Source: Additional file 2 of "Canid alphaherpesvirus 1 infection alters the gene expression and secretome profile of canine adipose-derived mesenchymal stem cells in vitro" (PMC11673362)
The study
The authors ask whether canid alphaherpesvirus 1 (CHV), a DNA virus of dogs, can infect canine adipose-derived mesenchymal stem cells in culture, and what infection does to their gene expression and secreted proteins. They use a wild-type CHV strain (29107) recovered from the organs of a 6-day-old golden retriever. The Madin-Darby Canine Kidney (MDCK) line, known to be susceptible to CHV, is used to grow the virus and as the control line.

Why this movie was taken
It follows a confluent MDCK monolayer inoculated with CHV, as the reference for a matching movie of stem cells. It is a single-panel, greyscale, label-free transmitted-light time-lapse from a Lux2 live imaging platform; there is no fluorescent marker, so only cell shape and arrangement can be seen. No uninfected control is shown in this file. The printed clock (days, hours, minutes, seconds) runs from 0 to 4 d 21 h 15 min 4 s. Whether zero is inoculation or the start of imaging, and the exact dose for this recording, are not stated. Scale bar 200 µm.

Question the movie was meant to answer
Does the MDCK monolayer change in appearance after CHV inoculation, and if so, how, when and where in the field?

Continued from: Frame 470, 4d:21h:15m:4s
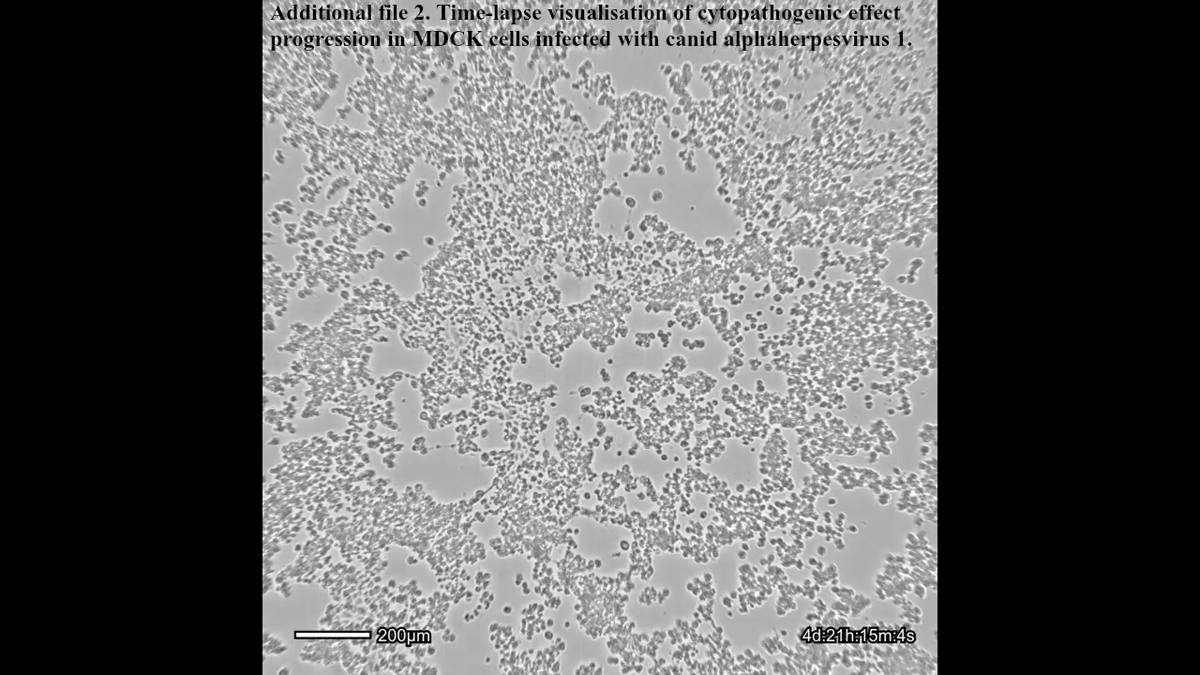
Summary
MDCK cells form a continuous epithelium, held by junctions and substrate adhesions under shared tension. CHV probably disrupts this balance as infection passes between cells. Until about 19 h the sheet stayed continuous while opposed streams of cells converged at roughly 30-60 µm an hour, packing the middle about threefold. Small openings visible from 19 h vanished by 23 h 45 min, either resealed or collapsed as fluid blisters. Rounded cells then accumulated, faster after 1 d 16 h, and lay across nearly the whole field by 2 d. Their number levelled off from about 2 d 5 h, while flat cells persisted between them. A second wave followed: clusters widened from about 2 d 19 h as flat neighbours turned plump, rounded-cell numbers rose again from about 3 d, and by 3 d 6 h foci were merging and a lasting gap had opened. Tearing spread through the joined foci from about 3 d 13 h and reached the early-rounding side by 4 d 4 h 45 min. Strands then snapped and recoiled, leaving clumps around bare ground by 4 d 21 h. Most rounded cells stayed in view, so loss of spreading and cohesion outpaced release.

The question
Yes, the monolayer changes profoundly, but the movie answers only partly, because attributing this to CHV needs an uninfected control. The cobblestone at 0 h becomes a field of scattered rounded cells by 2 d. Rounding starts at many sites, densest along the lower flank, and comes latest in one upper corner and in a central paved patch. At 3 d 6 h, foci on one side and below the centre are joining; at 4 d 7 h, gaps also split the opposite side; by 4 d 21 h, clumps and bare areas occupy most of the field. Multifocal starts, acceleration, a second wave and neighbour recruitment fit viral spread. Crowding or culture ageing could contribute, and infection onset, dose and cell death are not visible.

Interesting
1. Flat cells outlasted rounded neighbours, turning plump or retracting one to two days later, after a plateau of most of a day. They could be infected late, partly resistant, or survivors spreading to cover losses. Polarised MDCK cells yield more CHV when infected from the basolateral side (PMC9230387), so tight packing could also delay some cells by hiding that surface. I am fairly sure they persist, unsure why. Test with a fluorescent CHV reporter, single-cell tracking and viral antigen staining.

2. Gaps vanished within hours on day 1 but persisted or reopened from day 3. Infection may disable repair, or too few healthy cells may remain; the early holes may instead have been fluid blisters. Confidence is moderate. Test by scratching infected and uninfected sheets at set times, imaging actin and junctions.

3. Rounded cells stayed tethered, some on fine threads, and a broken strand recoiled. Contractility probably drives tearing, and the threads could be retraction fibres or virus-induced projections, since pseudorabies US3 kinase breaks down stress fibres and forms tunnelling nanotubes (PMC7694389). Confidence is good for tension, low for thread identity. Test with myosin inhibition, laser cutting, and imaging of actin, tubulin and labelled virus.

